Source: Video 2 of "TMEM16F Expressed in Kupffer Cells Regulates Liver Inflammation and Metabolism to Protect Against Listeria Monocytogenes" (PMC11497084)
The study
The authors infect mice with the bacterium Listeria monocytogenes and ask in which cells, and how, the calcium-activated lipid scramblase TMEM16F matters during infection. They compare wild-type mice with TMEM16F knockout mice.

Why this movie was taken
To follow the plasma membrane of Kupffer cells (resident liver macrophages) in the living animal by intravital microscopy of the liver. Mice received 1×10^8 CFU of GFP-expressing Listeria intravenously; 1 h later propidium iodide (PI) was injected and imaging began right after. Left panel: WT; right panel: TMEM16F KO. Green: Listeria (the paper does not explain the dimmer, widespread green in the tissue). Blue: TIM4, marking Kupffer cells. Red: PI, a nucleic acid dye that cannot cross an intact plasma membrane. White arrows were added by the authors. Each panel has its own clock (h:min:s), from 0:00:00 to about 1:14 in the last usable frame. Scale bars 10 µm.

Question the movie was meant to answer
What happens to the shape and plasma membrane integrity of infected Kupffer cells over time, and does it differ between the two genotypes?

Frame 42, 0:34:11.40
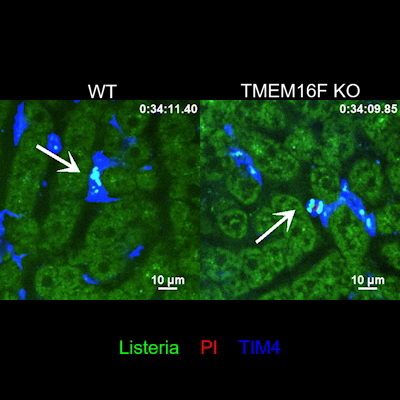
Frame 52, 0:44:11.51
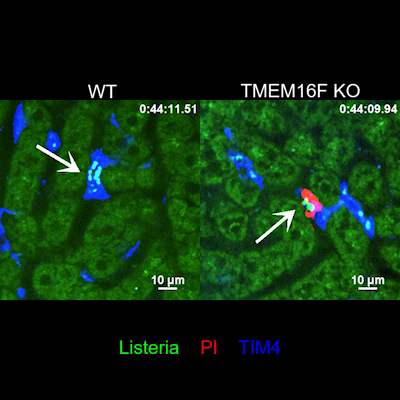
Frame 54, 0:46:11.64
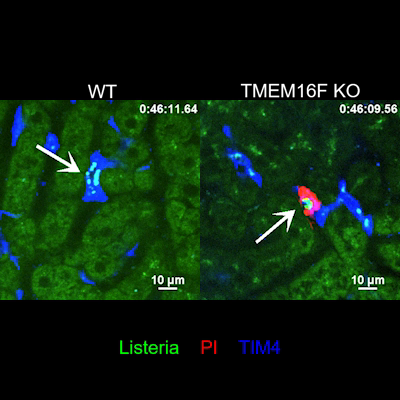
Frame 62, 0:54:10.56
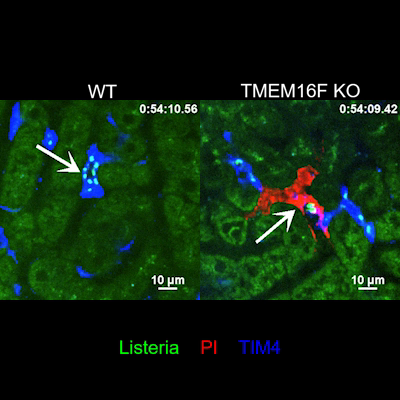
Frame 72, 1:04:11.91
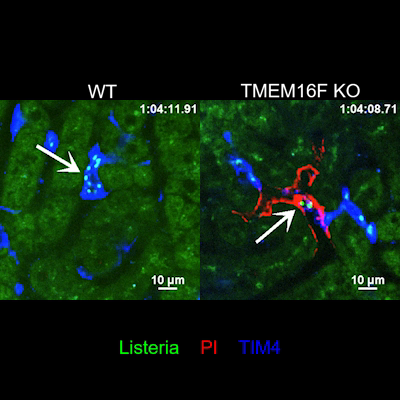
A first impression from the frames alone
The neighbouring TIM4-marked foot appears to erode just as the rapid spread occurs, so a second cell part may be failing. Seen: the foot is a full TIM4 triangle at 46 to 48 min. From 50 to 57 min it appears to narrow to a strip overlaid by PI, with a dark space where TIM4 had been, while the bridge and farther body stay unchanged. Inference: the notes treat this neighbour as merely coated, but it may lose part of its plasma membrane, shed TIM4 or retract. If the foot belongs to the lysed cell or to another dying cell, it could help explain the late burst. If it belongs to the survivor, that cell may sacrifice or seal off a damaged process.

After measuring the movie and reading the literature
Marker loss beside one burst liver macrophage
In one of one burst liver macrophages filmed with a DNA dye, a patch of cell-surface marker vanishes at the junction with the wreck three minutes after dye starts to spread, while the adjoining foot shrinks only slowly and the rest stays dye-free.

This is one event in one knockout animal panel. An infected TIM4-marked ball, joined to a triangular foot, a bridge and a larger body, turns PI-positive from about 35 min. The first reader thought that the foot eroded as PI spread, so that a second cell part might be failing. Tests that could settle this, a z-stack and a cell-boundary label, do not exist, and my WT control failed.

A real loss is there. At the junction of ball and foot a TIM4 patch drops from 95 to 50 px in a step at 52 min. PI does not hide it, since red falls there too; nor does the ball slide away, since the bacteria stay in place; and TIM4 in the wreck falls 27%. This is the dark gap.

The foot itself shrinks slowly. Its connected area falls from 229 px at frames 44-49 to 209, 189 and finally 155 px, starting before the spread and with no collapse to a strip in the window. Its tip is near its pre-lysis size during the window and shrinks clearly only after 58 min. Another KO Kupffer cell loses 13% late, and a control tip varies by up to 40%, so focus or drift may contribute, though the foot loses more. An earlier measure that suggested an unchanged core was at its ceiling and proves little.

The interpretation is not supported. PI appears outside the ball at 49 min, before the patch is lost, so that loss cannot cause the burst. Neck, bridge and body stay near PI background to 74 min while PI is strong on the foot a few pixels away. The simplest account is that the dead cell's membrane breaks up and its stained contents line an adjoining survivor. Coating rather than entry, ownership of the patch and mechanism are untested. Retraction or shedding by the survivor is possible; a small TIM4+ PI+ bead is seen, but published work doubts that shedding removes listeriolysin.

The source paper shows this cell in Fig. 7F and reports rupture and fragmentation. It outlines all parts as one Kupffer cell and says that PI spreads throughout the cells, whereas here most of the outlined TIM4 area stays PI-free. Either two touching cells were outlined together, or lysis stayed local; the movie cannot decide. Video S1 shows fragmentation, also plotted in Fig. 7D/E, but has no PI. What remains new is a small timing detail from a single event.

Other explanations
A. The surviving cell retracts or sheds the foot's edge (about 17%). For: area -26%, late tip loss, a TIM4+ PI+ bead. Against: the decline begins before the spread, the tip is near baseline in the window, and ordinary process movement would do the same.
B. Focus or tissue shift explains the slow foot and tip loss (about 12%; may add to the main reading). For: drift, KO green falling from 65 to 27, another KO cell down 13%, control tip swings up to 40%. Against: bridge and body hold, and it cannot make the local step.
C. The foot lyses as a second dying part (about 6%). For: PI overlies it and it shrinks. Against: no PI in neck, bridge or body, and most of the foot stays TIM4-bright.
D. PI masking or ball displacement makes the dark gap. Rejected: red falls with blue and the bacteria stay in place. PI overlay does make the foot look narrower in the merge.

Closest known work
PMC11497084 (source, opened) is nearest: same cell, rupture, PI spread and fragmentation; what is left is only the patch timing and the adjoining foot's slow shrinkage, in one event. PMC9865450 (opened): cells damaged by listeriolysin O shed vesicles during repair; similar to a shed bead, but not beside a lysed cell in liver. PMC6203718 (passages opened): listeriolysin O starts calcium-dependent shedding, but shedding does not seem to remove that toxin, which weakens a toxin-shedding reading of the bead. PMC9313019 (opened): intravital Kupffer cell blebbing, budding vesicles and PI permeability after adenovirus; no surviving neighbour's process in the passages read.

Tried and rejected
The WT control failed: a fixed box lost the cell, tracking crashed, and the last box was clipped at its lower edge; none is used. Phase correlation on the upper-left cell was uninformative. My earlier 'core unchanged' measure hits its ceiling and was replaced by connected area, which does show shrinkage. Masking and displacement were rejected for the patch. Scale bar not recovered, so values are in pixels. Searches found no direct match, but they cover only openly licensed titles and abstracts.

